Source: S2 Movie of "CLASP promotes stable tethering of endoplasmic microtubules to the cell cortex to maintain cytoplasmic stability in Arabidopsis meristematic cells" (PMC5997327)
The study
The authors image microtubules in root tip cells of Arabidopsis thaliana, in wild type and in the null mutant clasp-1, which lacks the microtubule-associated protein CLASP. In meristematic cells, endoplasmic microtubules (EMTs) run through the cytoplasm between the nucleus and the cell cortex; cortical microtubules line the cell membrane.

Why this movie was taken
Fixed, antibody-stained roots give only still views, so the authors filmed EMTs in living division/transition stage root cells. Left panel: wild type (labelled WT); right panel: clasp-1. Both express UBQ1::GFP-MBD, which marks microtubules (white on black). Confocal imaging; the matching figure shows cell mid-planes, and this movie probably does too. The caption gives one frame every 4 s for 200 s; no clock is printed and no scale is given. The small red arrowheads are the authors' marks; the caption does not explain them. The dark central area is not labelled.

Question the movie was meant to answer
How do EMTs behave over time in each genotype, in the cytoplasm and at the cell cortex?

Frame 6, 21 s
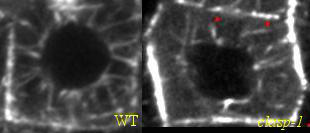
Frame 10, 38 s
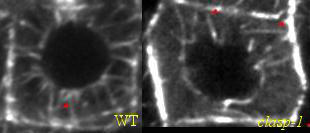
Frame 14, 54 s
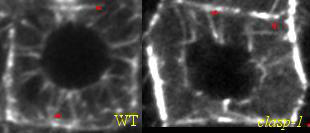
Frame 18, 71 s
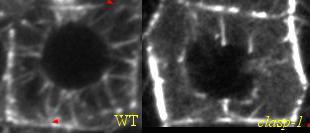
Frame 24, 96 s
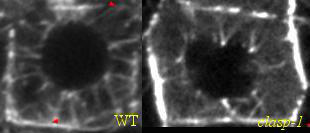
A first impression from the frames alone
EMTs keep meeting the mutant side wall at nearly the same place, which may be a preferred docking site. Seen: the EMT from the shared focus (17-50 s), the unmarked curved EMT (about 75-100 s), the short strand that meets the wall again from 112 s, and the bridge completed at 171-200 s all end on a short stretch of the same wall. Most of the lower half of that wall receives few or no EMTs. The inward strand seen at the wall from about 112 s seems to become the outer half of the later bridge, so the contact may last far longer than the marked contacts. Inference: clasp-1 may keep local cortical capture or re-nucleation sites, so weak retention may apply to some places and not to the whole cortex. Alternatives are one long-lived microtubule moving in and out of focus, or simply the shortest path from the nucleus.

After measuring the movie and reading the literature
A long-lived microtubule contact in a clasp-1 cell
In the one filmed root cell lacking CLASP, microtubules touch the same small stretch of side wall in about 82-94% of frames over 200 seconds, but this looks more like one lasting contact, rejoined once, than many microtubules each finding a special docking site.

The deciding tests, z-stacks and a plus-end marker in more mutant cells, are missing. Everything here comes from one cell in one plane.

In plant root cells, microtubules run from the nucleus to the cell edge, where CLASP helps hold them. The source paper says that without CLASP these contacts are brief. The first reader noticed that several microtubules seem to meet the mutant side wall at the same place, and suggested a preferred docking site.

The shared place is real. A kymograph just inside the wall shows one narrow track about midway up. Against empty stretches of the same wall, a strand is there in 82-94% of frames, and its position wanders by little more than one pixel. Its projected landing point and angle hardly change. The panel does not drift.

The description needs changing. Of four supposed meetings, only two arrivals are resolved; the rest is one track with a weak gap. From about 92 s the inner half fades to background while a stub stays at the wall. The stub's inner end then moves toward the wall, and near 150 s another strand extends from the nuclear side into line with it. The final bridge is mostly that second strand. A second contact, higher on the wall, lasts at least 43 of 49 frames close to the wall but is broken further in.

Two arrivals within six pixels would occur by chance in 14-30% of simulations, so they do not show a docking site. Both contacts lie near the wall points closest to two nuclear foci, although the distance profile is almost flat. My preferred account is one lasting contact, perhaps the splayed end of a cortical microtubule, rejoined once. A microtubule bowing out of focus is the strongest rival and is not excluded.

The paper does not describe this. Its mutant histogram has no attachment beyond about 80 s. Here the place is occupied unbroken for about 100 and 150 s at two measuring distances, but only 75-79 s at the third, and a place may hold more than one microtubule. So there is no contradiction. The discussion already offers partly detached cortical microtubules, reduced cortex attachment in clasp-1 is published, and capture sites are known in human cells.

What remains new is small: in this one cell, weak tethering was uneven along the cortex. No other movie opened shows live microtubules in the mutant.

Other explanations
1. One unbroken microtubule or bundle bowing out of the focal plane (30%, hard to separate from the favoured reading). For: faint inner pieces coexist with the stub in frames 29-31 and 36-39; clasp-1 EMTs wave (paper). Against: stub end and inner tip move separately. Not excluded.
2. Geometry setting the place. For: the wall point nearest the early nuclear focus (255,66) is y=56 and nearest the later focus (251,48) is y=40, close to sites B and A; 2 of 2 right-wall sites fit, but foci were chosen by eye afterwards. Against: nucleus-wall distance is almost flat (46-48 px over y 35-75, about 52 px below y 85), and site A exists before the later focus is bright. It may set where, not how long.
3. A cortical site that captures or nucleates independent microtubules repeatedly (first reader; 12%). For: same spot; if the four events were independent, four within 6 px would occur in only 2% of simulations from the focus (15 deg SD) and 0.1% along a uniform wall. Against: only 2 arrivals are resolved, and two within 6 px occur by chance in 30% (focus, 15 deg) or 14% (uniform).
4. Artefact (under 3%). Drift and repeated frames excluded; empty-wall control near zero.

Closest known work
Nearest: PMC5997327 (source, opened): same movie, stable anchoring in wild type, brief contact in clasp-1, partly detached CMTs offered as an explanation. Left as new: a long-occupied contact place and one apparent rejoining, in one cell.
PMC4715342 (opened in passages): clasp-1 CMTs have decreased cortex attachment; a weakly anchored CMT swings off and re-attaches (the Fig 4a example is captioned WT). Similar reversible attachment, but at the cell surface and with no lasting EMT site.
PMC3212562 (opened in passages): gamma-tubulin complexes at nucleus, cortex and cell edges in Arabidopsis, so cortical nucleation is possible; no EMT re-use of a site.
PMC4995097 (opened in passages): human cortical sites with CLASP and KANK1 capture microtubules near focal adhesions; animal and CLASP-containing.
PMC5399970 and PMC11217342 (not opened, abstracts only): cortical attachment and capture in mammalian cells.

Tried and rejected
Whole-cortex occupancy in both genotypes: many long wild-type tracks and several high-occupancy mutant places, so site B is not unique in the mutant. No near-wall lifetime count was made for the whole mutant cortex. The wild-type panel is visibly smoother and the path lies 10-20 px from the wall, so autocorrelation (0.44 against 0.05 at 150 s) was not used as a genotype test. Shortest nucleus-wall distance as a sharp predictor was rejected (flat profile). The random-landing test cannot prove a docking site: events are not independent, the site was picked afterwards, and two arrivals are compatible with chance. No speeds in micrometres (no scale). Brightness was not used to count microtubules.

